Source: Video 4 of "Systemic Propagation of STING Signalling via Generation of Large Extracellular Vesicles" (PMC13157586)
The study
The authors use a known Drosophila tumour model, made in the eye-antennal discs of larvae, to study how malignant cells communicate with the immune system.

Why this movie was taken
It is part of the basic description of the tumour tissue. An eye disc carrying clones that express oncogenic RasV12 and lack the polarity gene scribble (RasV12, scrib-/-) was dissected from a third-instar larva (7 or 8 days after egg laying) and filmed live in culture medium by confocal microscopy. A companion movie shows clones with RasV12 alone. Clonal cells express GFP, shown here in grey; tissue without GFP and the medium both look dark. Single panel; each frame is a projection of a 10 µm stack. The printed clock runs from 0 to about 14 min (caption: 15 min), with about 19 distinct frames, so roughly 45 s apart (our estimate). Scale bar 5 µm.

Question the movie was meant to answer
How do the GFP-labelled clone and its border behave over time, and does this differ from clones with RasV12 alone?

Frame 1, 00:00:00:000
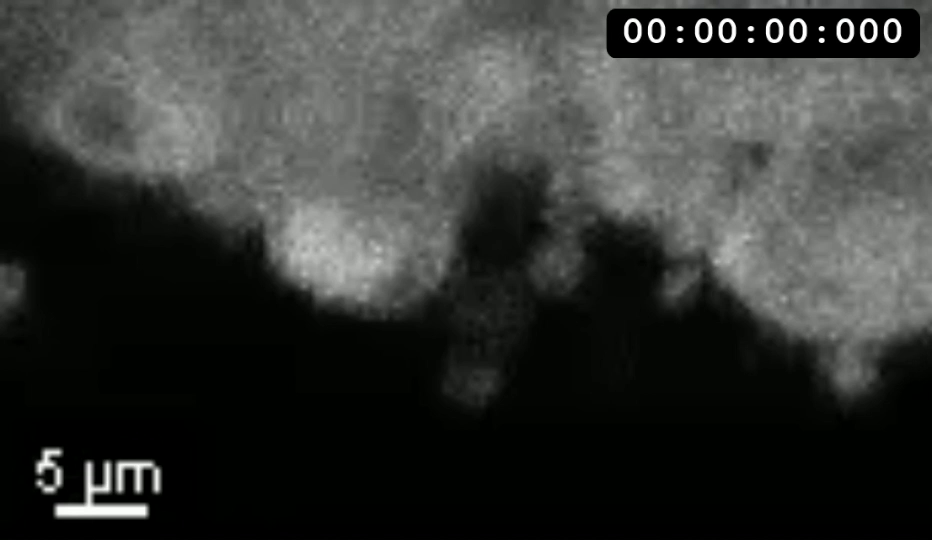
The eye disc is normally a flattened sac: a columnar retinal epithelium facing a thin peripodial epithelium, with cells held in register and polarised by Scribble at the basolateral cortex and by their junctions. In this clone, RasV12 drives growth and survival signalling while loss of scribble removes that polarity control. In other work on this model, the combination activates JNK, remodels actin, degrades basement membrane and makes the cells invasive, whereas RasV12 alone forms overgrown but non-invasive clones [PMC8396170]. The movie asks whether that difference shows at the clone's edge within minutes: does the border stay smooth, or do cells extend, bleb or release material?

At the start, the mutant cells form a continuous GFP-positive mass with few resolvable cell outlines, partly because 10 µm of depth is projected together. Its border is already uneven: cell-sized lobes, one especially bright, bulge outward, and knobs of about 2–3 µm sit along the edge. Beside a dark cleft lies a dim rounded body capped by a knob about 3 µm wide, and a small body next to the large lobe is already marked off from the border by a shallow notch. A separate-looking GFP-positive body lies off to one side. These could be protrusions, blebs or shed fragments; one frame cannot tell which, nor whether the dark space beyond is medium or unlabelled tissue. Small dark areas inside the clone may be nuclei, vacuoles or unlabelled cells.

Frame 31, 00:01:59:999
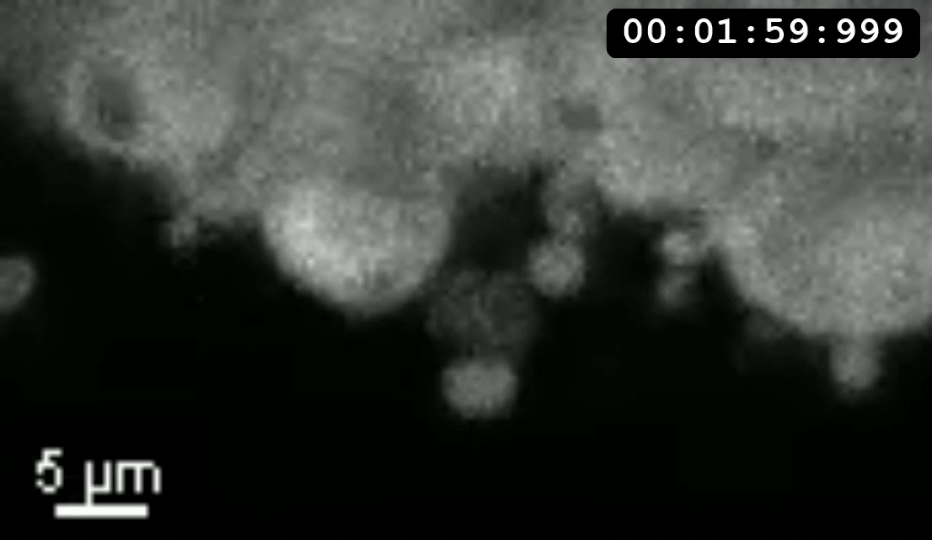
The clone's edge is remodelling on a scale of about a minute, with material both drawn out briefly and rounding up. Next to the large lobe, the border reaches toward the small body that already sat there, and for one time step the two form a single stretched projection; this then resolves into two touching beads, the lower one within about half a micrometre of where the small body stood at the start. The cell-sized bright lobe becomes a smoother dome. The knob beside the cleft becomes a rounder, brighter sphere of about 3 µm. A ragged body of roughly 2 µm appears against a previously smooth stretch of border.

The dim capped body looks wider, about 6 µm, and its cap, now nearly 4 µm across, is about twice as bright.

Rounded shapes filled with GFP fit blebbing, in which cytoplasm under pressure pushes out membrane where the actomyosin cortex is weak or detached. Blebs in other cells often retract within 1–2 minutes [PMC4632591], but the larger knobs here persist, so they may be stabilised blebs or fragments of dying cells. No piece visibly separates. The bodies beyond the edge brighten together while the clone brightens only slightly, so movement of this rim into the imaged depth probably accounts for some of the apparent growth, though less easily for the beading.

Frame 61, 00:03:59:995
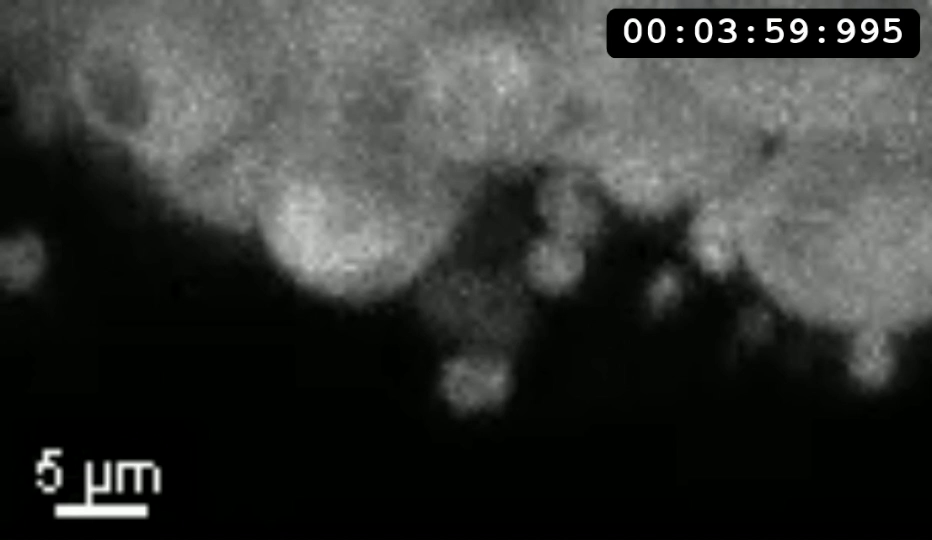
The clone is pulling material back beside the large lobe, which leaves a small piece of cytoplasm outside. The upper of the two touching beads moves about 2 µm against the lobe and becomes a rounder knob of about 3 µm, while the lower, about 2 µm, is left across a dark gap having moved only about half a micrometre. The parting therefore comes from withdrawal of the border bead more than from expulsion of the outer one. A second, fainter body becomes distinct just outside the large lobe, where earlier there was only a haze along its edge; it could have come from the lobe or risen into the imaged depth.

On the other side of the bright dome, the ragged body leaves the border by about 3:00, when a similar-sized body lies about 3 µm outside it. By the current frame it has gone, and the edge there is smooth. Visible at only two time steps, it is the one piece here that behaves like something free, but it may equally have been a passing fragment that touched the border.

Pinching at a narrow neck could release either large vesicles from living cells or apoptotic fragments; GFP shows only that the pieces carry clone cytoplasm, and a thin tether could go unseen. The sphere beside the cleft, now with a second rounded body brightening above it toward the clone, the capped dim body and the knob beneath the large lobe persist, outlasting typical retracting blebs.

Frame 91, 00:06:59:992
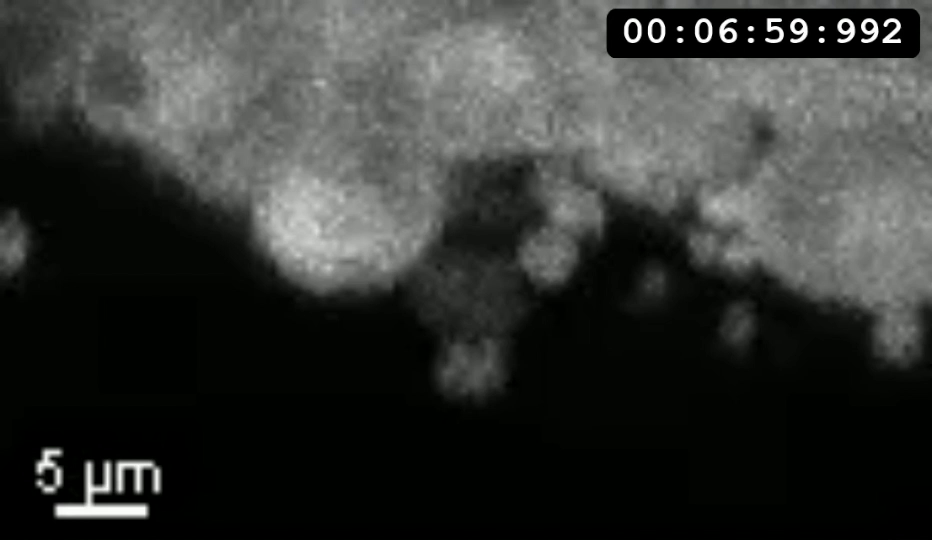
The clone's edge keeps breaking into smaller rounded units, while the pieces already beyond it do not float freely away. The 3 µm knob next to the large lobe swells unevenly by about 6:00. By 7:00 it is notched into two or three lobes of about 1.5–2 µm, none visibly released. Repeated local weakening and contraction of the cortex could do this in a living cell, as could apoptotic fragmentation.

The large lobe is itself being reshaped: its outer border draws inward by about 1.5 µm, more than the half micrometre or so by which neighbouring tissue shifts, and the knob on it travels about 2 µm along the edge. Local contraction would do this; a cell rotating or sinking through the imaged depth could look similar.

The parted bead dims, while its once-faint neighbour becomes compact and brighter. Opposite changes argue against bleaching and suggest the pieces are moving through the imaged depth. Each shifts only about 1 µm or less in three minutes; free 2 µm particles in medium should wander much farther, so they are probably tethered, caught in matrix or stuck to the chamber. They also fail to follow the lobe's border as it withdraws, so a short stiff link to it is unlikely.

The bright dome, the sphere beside the cleft and the capped dim body persist.

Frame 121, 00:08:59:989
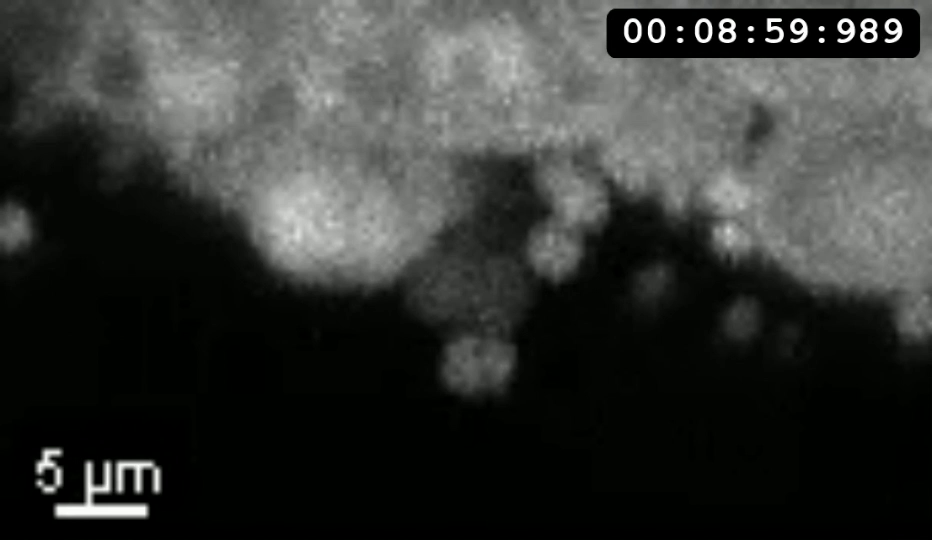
The fragmenting knob beside the large lobe is still being reshaped, and its steps do not all lead toward release. A dark gap first opens between its upper lobe and the lower pair. The pair persists for most of the interval, then gives way, within about a minute, to one compact, brighter bead of about 2 µm against the edge. The two lobes may have merged, or one may have retracted, as living blebs do when actomyosin reassembles beneath the membrane. Detachment or rotation out of view would look similar, so this does not rule out apoptotic fragmentation.

The knob beneath the large lobe slides a further 1.5 µm or so along the border, which is still drawing inward by about half a micrometre. The parted bead and its neighbour stay within about half a micrometre of their earlier positions, again favouring restraint by something other than the lobe. A fainter body becomes clearer beside them, but its origin is not seen. The dome, the sphere beside the cleft and the capped body persist.

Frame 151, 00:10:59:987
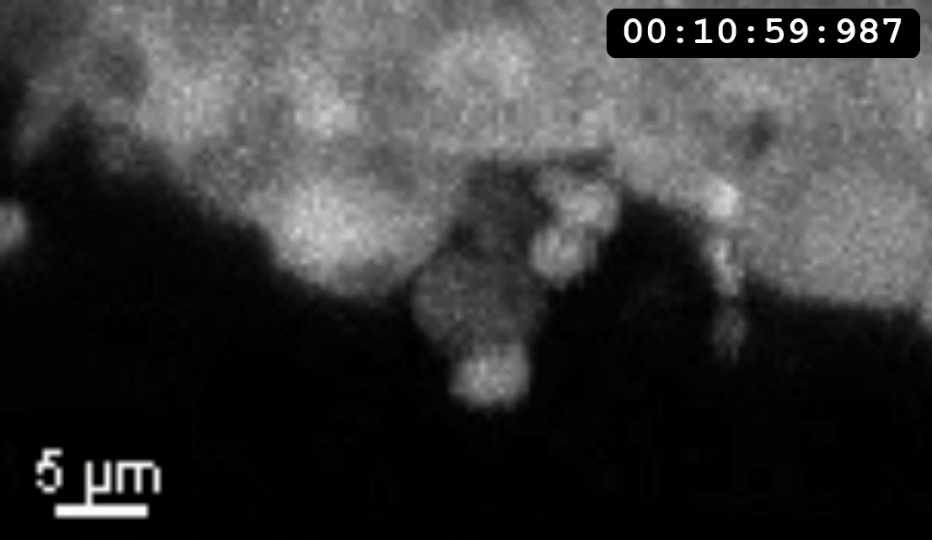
Clone material at the edge is again being drawn out as well as rounded up. The bead beside the large lobe lengthens over two minutes to about 3 µm, and the body lying beyond it shifts just under 1 µm until the two lie almost end to end with the bright knob at the border. This outer bead is the neighbour that became distinct beside the lobe, not the bead that parted earlier, and it was holding its place before the chain formed. A beaded membrane process under tension is possible, but so is a chance alignment: no continuous thread is resolved, and serrated outlines suggest movement during imaging exaggerates the last elongation. The bead that parted earlier fades where it stands to near background, and so does the faintest body, probably leaving the imaged depth.

The sphere beside the cleft and its upper partner stay together, but a dark gap opens between that partner and the clone. This may be a narrowing attachment, before release or simply a shift in angle.

The capped dim body becomes rounder and brighter together with its cap, again suggesting that this part of the rim is rising into the imaged depth. A compact bright spot emerges inside the clone, several micrometres in from the dome. At the far end of the clone, dim tongues of GFP-positive material about 3 µm long become visible beyond a dark-centred border cell that has drawn inward; they may be thin protrusions or deeper tissue coming into view. No release is seen.

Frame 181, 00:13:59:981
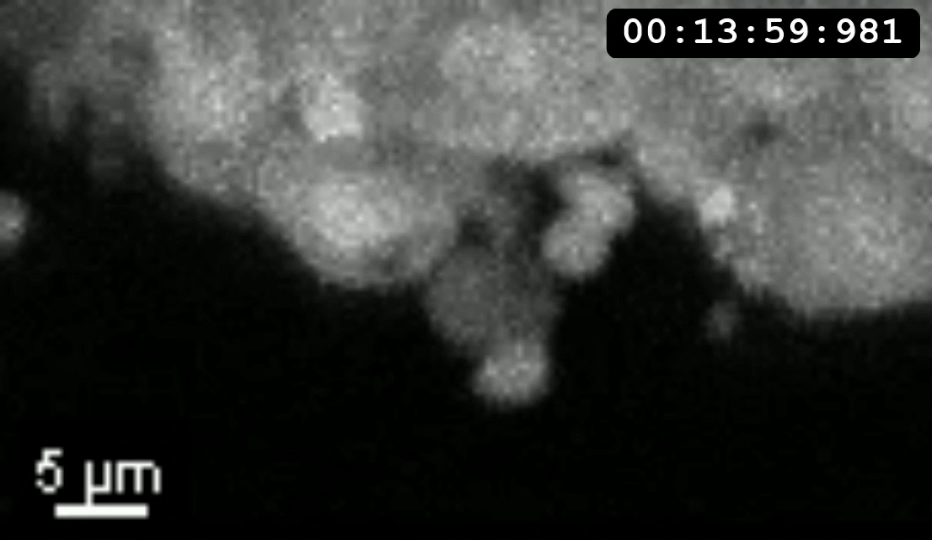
The drawn-out chain beside the large lobe breaks up, and its middle part returns to the clone. Within about a minute the middle bead moves sideways into small bumps on the lobe's edge. By 14:00 these have blended into the border, through retraction, fusion or simply overlap in the projection. A stretched process recoiling after its link failed would look like this, as would a living bleb being pulled back by actomyosin. At the same time the large lobe's border spreads outward again by about half a micrometre, so the lobe may partly have engulfed the bumps.

The outer bead is left dim across a gap, unchanged in brightness and having shifted less than 1 µm. It stayed put before, during and after the chain, so the chain was probably not what held it; a finer thread, matrix or the chamber surface is more likely.

The dome, the capped body and the paired spheres shift together by about 1 µm toward the large lobe, whose interior barely moves, so the tissue is deforming locally and the cleft side is being squeezed. The paired spheres persist, their gap from the clone unresolved. The spot inside the clone becomes compact and brighter, about 3 µm across, and the far-end tongues remain dim and ragged. The border thus stays active, but release remains unproven.

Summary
Scribble normally keeps disc epithelial cells polarised and joined. In this clone its loss is combined with RasV12, which drives growth and survival; other work links the pair to JNK activation, actin remodelling and invasion [PMC8396170]. The GFP-positive mass stays continuous for 14 minutes while its edge remodels into rounded bodies of about 2–4 µm. By 2:00 the border beside the large lobe reaches a small body already lying there, and the two appear as touching beads; they part by 4:00 because the inner one withdraws. The knob it forms divides into smaller lobes by 7:00, and two of these become one bead by 9:00. At 11:00 this bead lengthens toward a different outer bead, one that became distinct beside the lobe at about 4:00; by 14:00 it has merged with the border and the outer bead remains. The bead that parted at 4:00 fades in place by 11:00. Between 4:00 and 9:00 the lobe's border draws in by about 2 µm, roughly half of it shared with neighbouring tissue, then spreads partly back. The paired spheres beside the cleft and the capped dim body persist. Cortical weakening and actomyosin contraction could drive this, as could apoptotic fragmentation. GFP reports clone material, not its mechanism or viability.

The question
The clone border is irregular and active: knobs round, divide, elongate and rejoin within minutes. Separate-looking bodies fit shedding, but the beads at 4:00 are weak evidence, since the outer one stood there from the start. A ragged body that touches the border at 2:00, lies about 3 µm out at 3:00 and is gone by 4:00 is the best candidate for a free piece, though it may only have been passing. No piece is followed from a clear attachment into free drift, so release is not proven here. I see no sustained outward migration, only dim tongues about 3 µm long at the far end after 9:00.

The companion movie of RasV12 alone looks different. Its rounded, mostly separate cells almost hold their shape for 16 minutes, with no comparable beads forming at the outer border; after alignment, the average border shift over 12 minutes is about 0.3 µm, against 0.6–0.7 µm here. A second RasV12, scrib-/- movie resembles this one, with a comparable or larger shift, and small bodies lying several micrometres out before they disappear. These are single clones in different fields, so the difference is suggestive; several discs scored for the same events would settle it.

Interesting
First, the capped body holds less GFP than its neighbours, yet its signal nearly triples by 14:00 while the clone gains about a fifth. The spheres and the body off to one side brighten too, so this is probably the rim rising into the imaged depth; a dying cell leaking GFP should dim instead. The low GFP itself could mark a haemocyte that has taken up clone material, since plasmatocytes adhere to these tumours where basement membrane is lost [PMC8396170]. Confidence in that is low. A haemocyte marker and a membrane-integrity dye would test it.

Second, small bodies linger near the border instead of diffusing away (4:00 to 14:00), and they do not follow the lobe as its border withdraws. Fine slack tethers, remnants of matrix or adhesion to the chamber may hold them; the first two would keep tumour material close to its source. Confidence is moderate that they are restrained, low on how. A membrane reporter with labelled collagen IV, followed by collagenase or gentle flow, would test it.

Third, a compact bright spot of about 3 µm stands out inside the clone, several micrometres in from the dome, by 11:00 and sharpens by 14:00. It might be a condensing cell or an engulfed fragment, or a structure entering the imaged depth. Confidence is low. Full-depth imaging with a caspase reporter and a lysosomal dye would help.

